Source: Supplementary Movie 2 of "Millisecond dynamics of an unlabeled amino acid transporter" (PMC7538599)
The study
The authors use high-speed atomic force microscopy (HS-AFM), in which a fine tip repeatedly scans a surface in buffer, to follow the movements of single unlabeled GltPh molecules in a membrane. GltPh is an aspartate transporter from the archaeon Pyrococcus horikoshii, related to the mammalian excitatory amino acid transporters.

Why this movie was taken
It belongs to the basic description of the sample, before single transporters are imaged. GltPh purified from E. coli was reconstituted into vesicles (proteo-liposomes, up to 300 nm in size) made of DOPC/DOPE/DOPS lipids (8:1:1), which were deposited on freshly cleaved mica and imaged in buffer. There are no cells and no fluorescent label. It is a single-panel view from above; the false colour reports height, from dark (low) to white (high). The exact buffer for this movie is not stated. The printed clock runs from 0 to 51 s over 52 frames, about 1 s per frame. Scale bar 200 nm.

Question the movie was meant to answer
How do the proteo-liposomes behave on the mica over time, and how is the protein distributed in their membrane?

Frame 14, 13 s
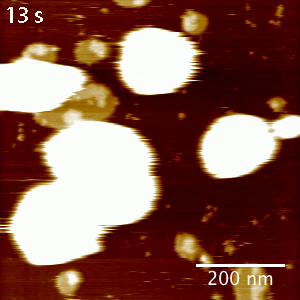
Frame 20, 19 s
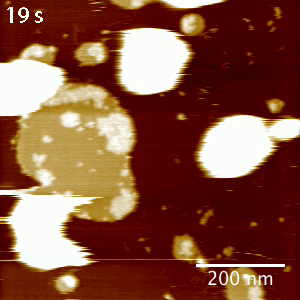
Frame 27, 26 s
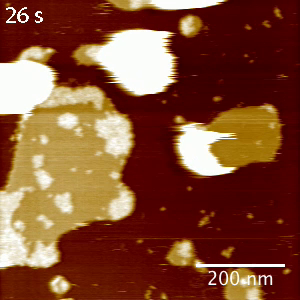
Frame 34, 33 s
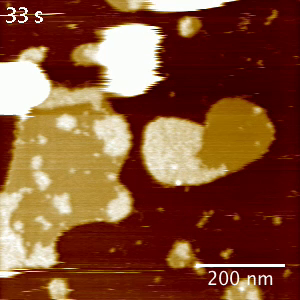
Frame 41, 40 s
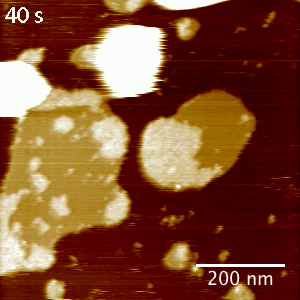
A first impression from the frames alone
A half-open vesicle persists for about 5 s before its last part unfolds. Seen: the vesicle opens at 24 s, but a tall crescent remains beside flat bilayer until 29 s. Its outer flank moves leftward over several scans, and the last part then opens within one scan. Established: once a pore forms on a strongly adhesive support, pure lipid vesicles usually finish opening much faster than this frame interval. Inference: an arrested half-open state implies something resists unrolling, perhaps stiff or curved packed GltPh, a pinned edge, or tip pressure holding a fold.

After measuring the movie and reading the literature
Protein-packed part of one vesicle unfolds last
When one transporter-filled vesicle burst on mica, its bare-lipid part flattened within about three seconds, while the part that proved to be almost solid transporter stayed up as a tall crescent for about five seconds and then flattened between two scans; why it waited is untested.

The cause of the delay cannot be tested with these movies: no protein-free liposomes are shown, scanning was never paused, and the clean case is one vesicle.

What is seen is firm. The right-hand liposome began to flatten at its bud in frame 23 and broke in frame 25. By frame 27 most of its lipid was down, but a tall crescent of about 1300 px stayed for four scans and was gone in frame 31. Its outer flank moved about 18 px leftward against drift of at most 0.2 px per frame. The first reader's observation stands.

The crescent's content is the useful addition. In frame 30, 94% of the final lipid area was flat and almost no GltPh-height membrane was exposed. One scan later the GltPh class rose from 347 to 3600 px and lipid only from 4189 to 4454 px. The crescent footprint lies 94% on the later GltPh patch. In this vesicle, bare bilayer opened first and packed transporter last.

Whether packing holds the vesicle half open is inference. Of seven openings timed, five took one or two frames, one took six, and one, cut by the image edge, about four. Zero of the four in Movie 1 waited, although all carried GltPh patches. One of these was 84% GltPh by area and still opened in two frames, which speaks against protein fraction as the cause. The delayed vesicle does have the largest continuous patch, 3397 px against 365-1194 px in five comparison vesicles, but that is one point against five, and the patch also lay furthest from where opening began.

The tip was tested too. Movie 1 was scanned bottom to top, and a row-by-row comparison places all four of its openings under the tip. In the main movie the same test was partial for frame 25 and unclear for frames 15, 20 and 23, and one control showed a similar trend. The crescent's final fall did not show it: every part of frame 31 already resembles the later state, so it fell while the tip was elsewhere or at first touch.

The source paper reports spreading, fusion and packed domains; the text read and Fig. 1 do not show this vesicle or any opening order. The artwork of Fig. S2 could not be displayed. The nearest paper opened, PMC2680641, describes slow half-open rupture of cholesterol-rich liposomes; PMC5680215 says protein-rich vesicles resist rupture. Left as new is the order within one vesicle. Ten searches found no such report, but they covered only open papers.

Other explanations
1. GEOMETRY OR PINNING (about 0.25). Seen: the cap lay opposite the bud where opening began. The part furthest from the pore may open last whatever it contains, with a pinned edge. Against: the other vesicles show no such wait. Not excluded, since position and composition are confounded.
2. TIP (about 0.25 for setting the timing). Seen: in Movie 1 frame 46 lower rows match frame 45 and upper rows frame 47, so scanning runs bottom to top there; the main movie is assumed the same. Row-by-row, all 4 Movie 1 openings are closer to the earlier frame at the bottom and to the later frame at the top (bottom 1.0, 0.93, 0.93, 0.67; top 0.17, 0, 0.38, 0.13), so they happened while the tip was on the vesicle. Against: in the main movie the test is clear in none of frames 15, 20 and 23 and only partial in frame 25 (top 0.05, middle 0.67, bottom 0.43), and one no-event control gave a similar trend (0.5, 0.7, 0.84). For the final step the rows do not show it: frame 31 is like the later frame throughout (0, 0, 0.13), and has no tall pixels at its first rows, so the crescent fell while the tip was elsewhere (up to about 0.8 s) or at first touch. A delayed effect of repeated scanning remains open.
3. SEPARATE OR RESEALED VESICLE (about 0.08): a closed, protein-rich remnant that broke later. Against: one object shrinks continuously into the crescent. Not excluded.
4. ARTEFACT (about 0.02): drift, smear or splice. Against: drift at most 0.2 px per frame, stable shape over 4 scans, no duplicates.

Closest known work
Nearest: PMC2680641 (opened at passages). It describes AFM by Jass et al. of cholesterol-rich liposomes whose upper bilayer slides or rolls down beside the lower one, slowly. Same: staged, half-open rupture seen by AFM. Differs: no protein. Jass itself not opened.
PMC5680215 (opened at passages): protein-rich plasma-membrane vesicles are rigid and do not rupture easily. Same: protein resists opening. Differs: whole vesicles.
PMC9023468 (opened at passages): HS-AFM of vesicle spreading; a lower setpoint raised lipid coverage, which supports a tip role.
PMC9580449 (opened at passages): partial membrane coating of nanoparticles as an intermediate.
PMC9097520 (abstract only): heart-shaped patches from ruptured giant vesicles.
What is left as new: within one vesicle, bare bilayer down first and the packed transporter patch last.

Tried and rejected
Drift as the flank movement: rejected. Spliced or repeated frames: none. Steady closure: rejected by the plateau. Protein fraction as predictor of the delay: came out against (84% GltPh vesicle opened in 2 frames). My first count of seven ruptures under the tip: withdrawn; the row test supports 4 (Movie 1), with frame 25 partial. Lower-left vesicle as a 7-frame case: withdrawn, contaminated by its neighbour. The scale bar was not found by script, so nm values (about 2.3 nm/px) are by eye.

